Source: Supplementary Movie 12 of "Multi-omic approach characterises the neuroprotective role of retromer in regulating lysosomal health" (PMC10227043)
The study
The authors delete VPS35, a core subunit of the Retromer sorting complex, in human H4 neuroglioma cells. They compare knockout cells with wild-type and rescued cells using proteomics, RNA sequencing and microscopy, to learn what Retromer does for endosomes and lysosomes.

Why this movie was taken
It is part of a live-imaging comparison of autolysosomes in wild-type and VPS35-knockout cells. This is a close-up of one knockout cell co-transfected with LAMP1-GFP (lysosomal membrane protein) and mCherry-LC3 (autophagy marker). Only the mCherry channel is shown, in red; in this series, compartments carrying both markers are treated as autolysosomes, but LAMP1 cannot be seen here. Single panel, spinning disk microscope, 37 °C, about 2 frames per second. The printed clock runs from 0:00:00 to 0:05:01 (about 5 min). Scale bar 1 µm; printed magnification 192x. Cells were imaged in amino-acid-free starvation medium or in full medium; which was used here is not stated.

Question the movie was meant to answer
How do LC3-labelled compartments behave over a few minutes in a cell without VPS35, in shape, position and membrane dynamics?

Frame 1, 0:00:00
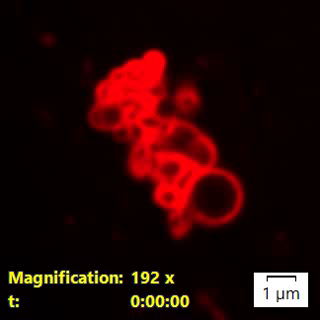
Autophagy marks its membranes with LC3, which is attached to lipid as an autophagosome forms around cargo. The autophagosome then fuses with lysosomes to make an autolysosome, whose contents are digested and whose membrane is normally retrieved, partly through tubules that re-form lysosomes [PMC6697732]. Retromer, built around VPS35, acts upstream by recycling proteins out of endosomes, so its loss could alter what lysosomes receive and how they turn over membrane. The movie asks whether LC3 compartments lacking VPS35 still move, fuse, bud or tubulate within minutes.

At the start, this knockout cell holds most of its visible LC3 in one crowded cluster about 7 µm long, with only faint puncta around it. mCherry-LC3 outlines many packed vesicles, mostly under 1 µm, plus a round vacuole nearly 2 µm wide and a larger, elongated neighbour pressed against it. The vacuole's even rim and dark lumen place LC3 on its limiting membrane, and the companion LAMP1 view of this cell gives it a weak LAMP1 rim. That fits a swollen autolysosome, or LC3 attached directly to a single-membraned endolysosome. The elongated compartment's outer wall shows little LAMP1, so part of it may be an unfused autophagosome. At the opposite end LC3 signal is clipped at the display maximum, so crowded membranes merge in the picture. Whether these neighbours are fusing or merely tethered, one frame cannot tell.

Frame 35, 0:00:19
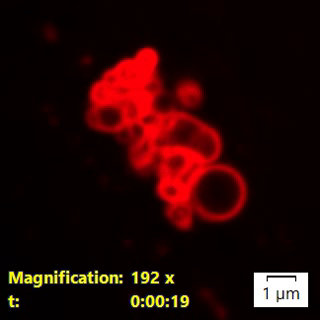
The LC3 compartments stay bound together as one cluster and, over these 19 s, do not visibly fuse, bud or send out tubules. The round vacuole keeps its diameter and even rim, and the membranes between it and its neighbours persist, so prolonged contact fits tethering or crowding better than fusion in progress. It does not exclude slower fusion or brief exchange too small to resolve.

The cluster is not rigid. Its dense end and its vacuole end shift by only about 0.2 to 0.3 µm in partly different directions, and the elongated compartment's outline straightens slightly, so the group flexes rather than merely drifting with the stage. Cytoskeletal jostling of linked organelles is a probable cause; no compartment makes a long, directed run. The elongated lumen keeps a faint mCherry haze between darker areas, possibly undigested LC3-bearing material or membrane just out of focus. Small vesicles whose lumens become clearer or fuzzier have probably tilted or changed focus.

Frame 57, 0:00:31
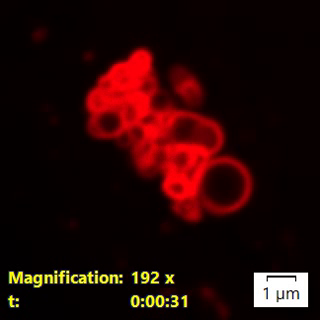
The LC3 cluster now turns almost as one body: its dense end and its vacuole end swing in opposite senses by about 0.2 to 0.3 µm, a pivot of roughly 5 to 6°. Most neighbours keep their contacts through the turn, which strengthens the case for tethering or tight packing. Stage drift cannot produce rotation, so cytoskeletal forces or cytoplasmic flow probably turn the group. The round vacuole keeps its diameter and rim, with no visible fusion or fission, and the elongated compartment's haze and darker area turn with it, as expected of contents within its lumen.

The small LC3 body beside the cluster changes most. It stays roundish until about 0:00:25, then by 0:00:27 shows a dimmer extension pointing away from the elongated compartment, and is about 1.5 µm long at 0:00:31. In the companion LAMP1 view one continuous LAMP1 outline lengthens around this LC3 signal, so a single autolysosome with LC3 in its lumen is probably being stretched, or shows a longer section as it tilts, rather than a second vesicle arriving. Its inner side stays joined to the cluster by a LAMP1-positive bridge, which could hold it while the far end is pulled. Nothing has detached.

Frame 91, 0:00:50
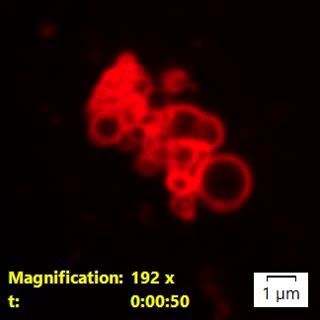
The LC3 cluster keeps turning and bending without exchanging membrane visibly. Between 0:00:31 and 0:00:50 the tip of its dense end swings sideways by about 0.5 µm, while the round vacuole shifts only about 0.1 µm and keeps its size and even rim. Neighbours stay in contact, so the linkage is flexible rather than rigid.

The elongated compartment changes shape most clearly: its smooth outer wall becomes indented by about 0:00:47, giving two shallow lobes, roughly where the darker lumen meets the hazy one. Pressure from neighbours or a local constriction could deform it so. Two overlapping vesicles could also look like this, but no bright septum divides them, and nothing has split.

The small outlying body is round again by 0:00:41, about 0.9 µm wide. Its signal now lies where the dim extension was, with only a faint trace on the opposite side. The companion LAMP1 view shows a single outline shortening and rounding around the LC3, still joined to the cluster by a LAMP1-positive stalk. One autolysosome that stretched and recoiled, perhaps tilting as it did so, explains this better than budding or two vesicles trading focus.

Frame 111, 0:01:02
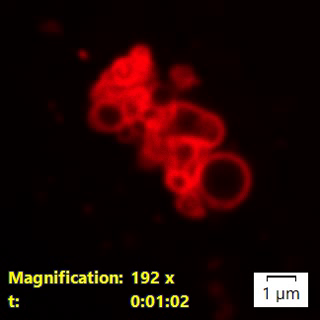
The LC3 cluster keeps bending around a nearly stationary vacuole end, again without visible fusion or fission. From 0:00:50 to 0:01:02 the dense tip swings a further 0.5 to 0.6 µm, while the large round vacuole moves less than 0.1 µm and keeps its diameter. That vacuole end is probably better anchored, or simply harder to move. A ring-shaped vesicle at the dense end travels with the swing and becomes slightly oval, as a deformable membrane pressed or pulled by neighbours would.

The elongated compartment's indentation largely smooths out, so the two-lobed shape now looks like reversible deformation rather than progressing fission, though a tilt could contribute.

A small LC3 punctum appears beyond the dense end at about 0:00:52 and then hovers within roughly 0.3 µm. Such sudden arrival favours a vesicle entering focus over new autophagosome formation, which typically takes minutes in other work. The outlying body dims slightly more than the photobleaching cluster and keeps a short point, but releases nothing. Its LAMP1 ring stays sharp in the companion view, so its equator is still in the focal plane; bleaching probably accounts for part of the loss of LC3 signal.

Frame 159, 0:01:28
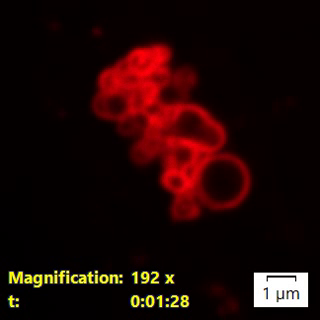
The LC3 cluster's dense end stays nearly still until about 0:01:15, then swings and rolls within roughly 9 s, carrying its tip about 0.6 µm. Small ring-shaped vesicles become distinguishable within it. They were probably there all along, stacked and hidden by a signal that exceeded the display range at the start and has since bleached below it, so one mass need not be dividing. The round vacuole barely moves and keeps its diameter, which again suggests uneven anchoring; fast pivots between pauses suit intermittent cytoskeletal force.

The elongated compartment's outer wall flattens and indents again, tapering toward the vacuole with its haze in the narrow end. A recurring dent without division supports reversible deformation over progressive fission. Beside it, a dim LC3 vesicle protrudes from the cluster's flank by about 0.3 µm from 0:01:11 onward. It stays attached and blurred, so sliding out from behind its neighbours is likelier than budding, though budding is not excluded.

The outlying body fades further without releasing anything, and the lumen of its LAMP1 ring fills in by 0:01:28 in the companion view, as a section leaving the equator would. The small punctum is lost after 0:01:06; the one seen at 0:01:28 may be different.

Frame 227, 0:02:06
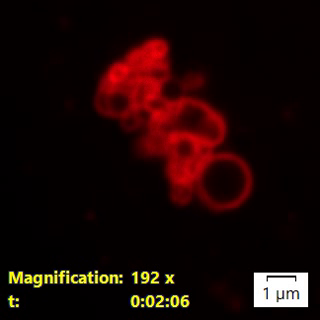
The LC3 cluster enters a quieter phase: its dense tip advances only about 0.2 to 0.3 µm in 38 s and the round vacuole stays put, again with no clear fusion or fission. The elongated compartment still reshapes. Its outer wall rounds out while its inner wall bows inward over a neighbouring vesicle, making it bean-shaped. Such yielding implies slack membrane, more than its volume needs, whereas the vacuole's steady sphere suggests it is fuller and tenser.

The small ring-shaped vesicle beside the vacuole loses its distinct outline by about 0:01:54, and the end vesicle beyond it draws inward about 0.4 µm by 0:02:06. Rolling out of focus is likelier than fusion, since no merged lumen appears, but fusion is not excluded.

The outlying body brightens into a filled disc, then flattens and dims between 0:02:00 and 0:02:06. Its return supports focus changes behind its earlier fading. The flank protrusion blurs and recedes without visibly detaching, weakening the budding idea.

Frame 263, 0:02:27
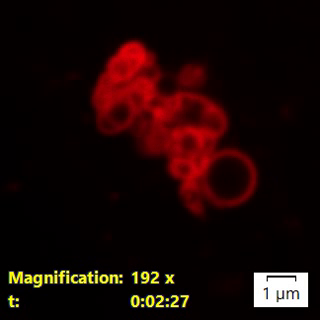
The LC3 cluster ends its quiet phase with another roll of the dense end. Little moves until about 0:02:17, then within 10 s the tip swings roughly 0.7 µm sideways while the ring-shaped vesicle at its base shifts about 0.4 µm in a different direction. The tip resolves into an oval vesicle, while a small ring near the base fades. Coordinated turning in depth explains this better than fusion or fission, and intermittent cytoskeletal force remains the probable driver.

A small ring also reappears beside the round vacuole by 0:02:20. If it is the vesicle lost earlier, it was hidden rather than fused. The vacuole shifts about 0.25 µm but stays spherical.

The end vesicle beyond that ring tapers from about 0:02:10 and keeps a short point. This could be an early tubule, but its broad base and lack of further growth also fit stretching or tilt. In the elongated compartment, the haze becomes a faint band setting off the narrow end, so internal membrane or overlapping vesicles remain possible.

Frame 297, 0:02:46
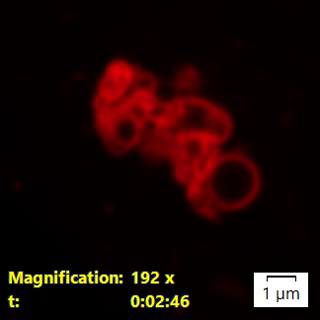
The LC3 cluster's dense end folds back toward the rest of the group. Its tip travels about 0.7 µm, mostly between 0:02:33 and 0:02:42, and the ring-shaped vesicle at its base follows by roughly 0.6 µm in a similar direction. The round vacuole shifts only about 0.2 µm and stays spherical. This shared movement again points to linked organelles, probably moved by cytoskeletal force. A dim ring becomes clear beside the tip, more likely rotated into focus than newly made.

The faint band in the elongated compartment softens into diffuse haze, but the step between its darker and hazier lumens persists. A membrane tilting out of the focal plane would also blur this way, so a septum, two overlapping vesicles and lumenal material all remain possible. The small ring beside the vacuole blurs again by about 0:02:36; its repeated loss and return make focus change likelier than fusion.

The end vesicle moves with the vacuole and presses along its side. Its short point persists for over 30 s without clear growth or release. In the companion LAMP1 view, the point is the tapered end of one LAMP1-bounded vesicle, and another LAMP1 vesicle without LC3 touches it at first. It therefore looks more like a stretched or pulled membrane than an extending LC3 tubule. No fusion or fission is visible.

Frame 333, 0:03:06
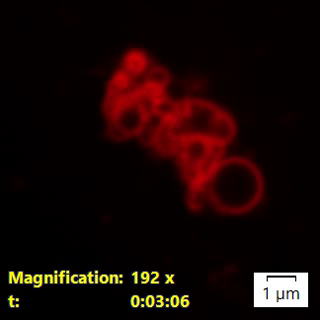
The LC3 cluster's dense end holds fairly still until about 0:02:59, then swings its tip roughly 0.7 µm outward in 7 s, partly undoing the earlier fold. The ring-shaped vesicle at its base follows by about 0.4 µm while the round vacuole barely moves, so the flexible linkage and burst-like motion persist.

The tip's bright oval resolves into two filled bodies, first hinted at about 0:02:52 and about 0.8 µm apart by 0:03:06. This is the best candidate for fission so far, but no narrowing neck is seen. Two overlapping vesicles rolling apart are likelier, especially as the haze beside the base ring also sharpens into small membranes.

The end vesicle loses its point by about 0:02:56 without visible release, then rounds up and hangs away from the vacuole's side. That supports stretch and recoil, or tilt, over a growing tubule. Bright material reappears inside the elongated compartment's narrow end, and the outlying body fades again, probably leaving focus.

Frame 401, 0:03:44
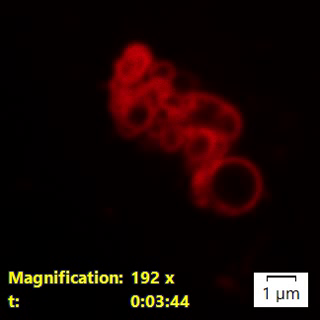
The two bright bodies at the cluster's tip close back together, which weakens the fission reading. They remain distinct at 0:03:12, form one elongated mass by 0:03:19, and by 0:03:44 look like a single oval with a brighter rim around hazy content. Either two vesicles are again overlapping in depth, or one compartment has rolled to show a different section. Fusion could also give one oval, but no opening between the two bodies is seen.

At the vacuole's side, a small LC3 ring sharpens by 0:03:12, persists at 0:03:19 and blurs by 0:03:25. The end vesicle then flattens against the vacuole by 0:03:31 and stays pressed there, while the vacuole remains spherical. This fits renewed crowding or tethering, with no tubule growing or detaching.

The outlying body flashes up as a dim disc around 0:03:25 and is almost lost by 0:03:31, too fast for LC3 recruitment and dispersal to be likely, so it probably crosses the focal plane. The rest of the cluster shifts about 0.3 µm relative to the steadier vacuole, keeping its contacts.

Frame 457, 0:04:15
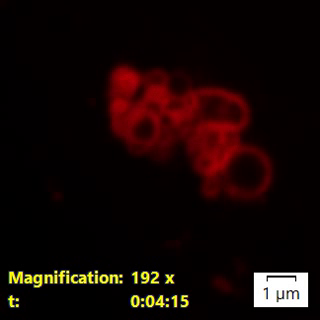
The LC3 cluster now makes its largest turn so far, its long axis rotating by roughly 15° as both ends swing in opposite senses. The dense tip moves about 0.8 µm fairly steadily, while the round vacuole moves about 0.6 µm, faster after 0:04:05. The vacuole end is therefore not firmly anchored, as earlier notes suggested. Because most neighbours stay together, tethering plus cytoskeletal force or cytoplasmic flow still fits.

The tip's single oval becomes two filled bodies again, clearest by 0:04:10 and about 0.9 µm apart. If these are the earlier pair, their return favours two vesicles overlapping and rolling apart over fusion or fission, although no membrane can be traced throughout.

Beside the elongated compartment, ring-shaped vesicles blur into haze, then small lumens and a rounded body emerge by the vacuole at 0:04:15. Turning in depth explains this better than rapid remodelling. The vacuole's outline dims and narrows slightly late on, probably an off-centre section rather than shrinkage. No tubule extends or detaches.

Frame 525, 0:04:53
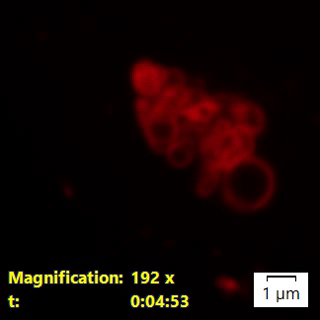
The LC3 cluster finishes its turn and then swings back. Its tip drifts about 0.7 µm toward the vacuole end until about 0:04:34, turning the long axis several degrees further, then after 0:04:41 swings back roughly 1.1 µm, over half of it in the last 6 s, reversing the axis by about 11 to 17°. Neighbours move along, again suggesting linked organelles under intermittent force. The vacuole shifts about 0.4 µm and regains an even, round rim, supporting the off-centre reading of its earlier narrowing.

The smaller tip body fades in place by about 0:04:47, still apart from its partner, so leaving focus is likelier than fusion. Beside the base ring, haze gradually resolves into a small LC3 ring, probably a vesicle rotating into view.

The end vesicle lengthens to about 1 µm by 0:04:28, then tilts away from the vacuole. The companion LAMP1 view shows a LAMP1 outline around its LC3, as in a stretched autolysosome rather than a thin tubule, and nothing detaches. The elongated compartment shows a clear band between two lumens until about 0:04:46, then loses much of its outer rim, leaving a bright body beside a small lumen. Rolling probably explains this loss. The band's long persistence favours an internal membrane or two pressed vesicles over passing haze.

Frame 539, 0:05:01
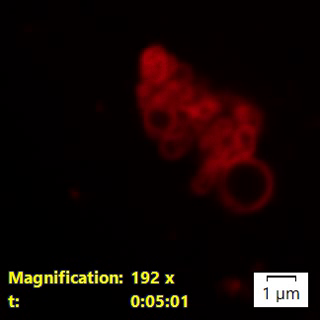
The LC3 cluster ends the movie still turning as a linked group. Its tip moves a further 0.5 µm in 8 s, and the ring at its base and the smaller ring beside it follow by nearly 0.4 µm, while the round vacuole shifts only about 0.1 µm and keeps its size. The tip body changes from nearly uniform to a brighter rim around grainy contents, probably a new section through a vesicle with LC3 inside. The companion view shows strong LC3 but almost no LAMP1 there, so it may be an autophagosome that has not joined a lysosome.

The small lumen within the remains of the elongated compartment fades by about 0:04:57 as a separate small ring sharpens nearer the vacuole. Both are faintly visible at 0:04:56, so two vesicles trading focus is likelier than one moving or dividing.

Over 5 min, these knockout LC3 compartments jostle and deform, but show no clear fusion, fission or lasting tubule. In the wild-type companion close-up, an LC3 compartment repeatedly extends a thin LC3 tubule, some about 2 µm long. The contrast fits impaired tubulation without VPS35, but rests on one cell of each kind, and brief or out-of-plane events could be missed.

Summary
Autophagosomes carry lipid-linked LC3 and fuse with lysosomes, whose membrane is normally recovered partly through tubules [PMC6697732]. Retromer recycles proteins from endosomes upstream, so its loss could alter this turnover. In this VPS35-knockout cell, LC3 compartments stay together for 5 min as a flexible cluster of vesicles, many of them ring-shaped. The group pivots at 0:00:31, then turns in bursts between pauses (0:01:15–0:01:28, 0:02:17–0:02:27, 0:02:59–0:03:06). Its largest swing turns the long axis about 20° between 0:03:44 and about 0:04:37, then reverses by about as much by 0:05:01. Tethering or crowding plus cytoskeletal force probably explains this. The round vacuole keeps its outer diameter within about 5%, near 2 µm, while its elongated neighbour dents, smooths and becomes bean-shaped (0:00:47–0:02:06). Paired bodies at the tip separate, overlap and separate again (0:03:06–0:04:15), as vesicles rolling in depth would. Total signal falls by about 60%, probably by photobleaching, so fading is not evidence of LC3 release.

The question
The movie answers partly. LC3 compartments are mostly round or oval, clustered and deformable, and they move locally without long directed runs. From 0:00:00 to 0:05:01 the vacuole persists as an even ring; 0:00:50 and 0:02:06 show its neighbour's shape changes. No clear fusion, fission or lasting tubule leaves the cluster. The outlying body stretches and rounds up (0:00:27–0:00:41), and the end vesicle's point (0:02:10–0:02:56) retracts or tilts away. In the companion LAMP1 view both are LAMP1-bounded vesicles with LC3 inside. A wild-type compartment filmed the same way repeatedly extends thin LC3 tubules, some about 2 µm long, so the lack of them here fits impaired autolysosome tubulation. One cell of each kind, one focal plane, dimming and crowding limit this; a faint separate streak at 0:00:00 and 0:00:50 could be tubular or blurred puncta.

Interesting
First, the compartments in one cluster differ in lysosomal identity. In the companion view the base ring, outlying body and end vesicle carry clear LAMP1, the vacuole a weak rim, and the tip bodies and the elongated compartment's outer wall almost none. The LAMP1-poor ones may be autophagosomes that touch lysosomes for minutes without fusing (moderate confidence, as weak LAMP1 could be missed). Test with a second lysosomal marker, an acidity-sensitive tandem LC3 and syntaxin 17. The vacuole also stays spherical while its neighbour folds, so tension or filling may differ too.

Second, LC3 outlines the large vacuole around a nearly dark lumen. Its weak LAMP1 rim fits a swollen autolysosome, or LC3 attached directly to a damaged or stressed endolysosome. The rim pattern is certain; its origin is open. Test by blocking canonical autophagy (FIP200 loss) or, separately, direct conjugation (ATG16L1 K490A, which spares canonical autophagy [PMC5813257]).

Third, the base ring and vacuole draw together from about 4.5 µm between centres until about 0:02:15 to 4.1 µm at 0:03:44 and 3.7 µm at 0:05:01, while the far tip stays about 5.5 µm from the vacuole. The cluster is therefore folding or rolling rather than compacting as a whole (low to moderate confidence, because tilt could mimic it). Test with fast three-dimensional imaging, nocodazole and depletion of HOPS tethers, alongside wild-type and rescued cells.

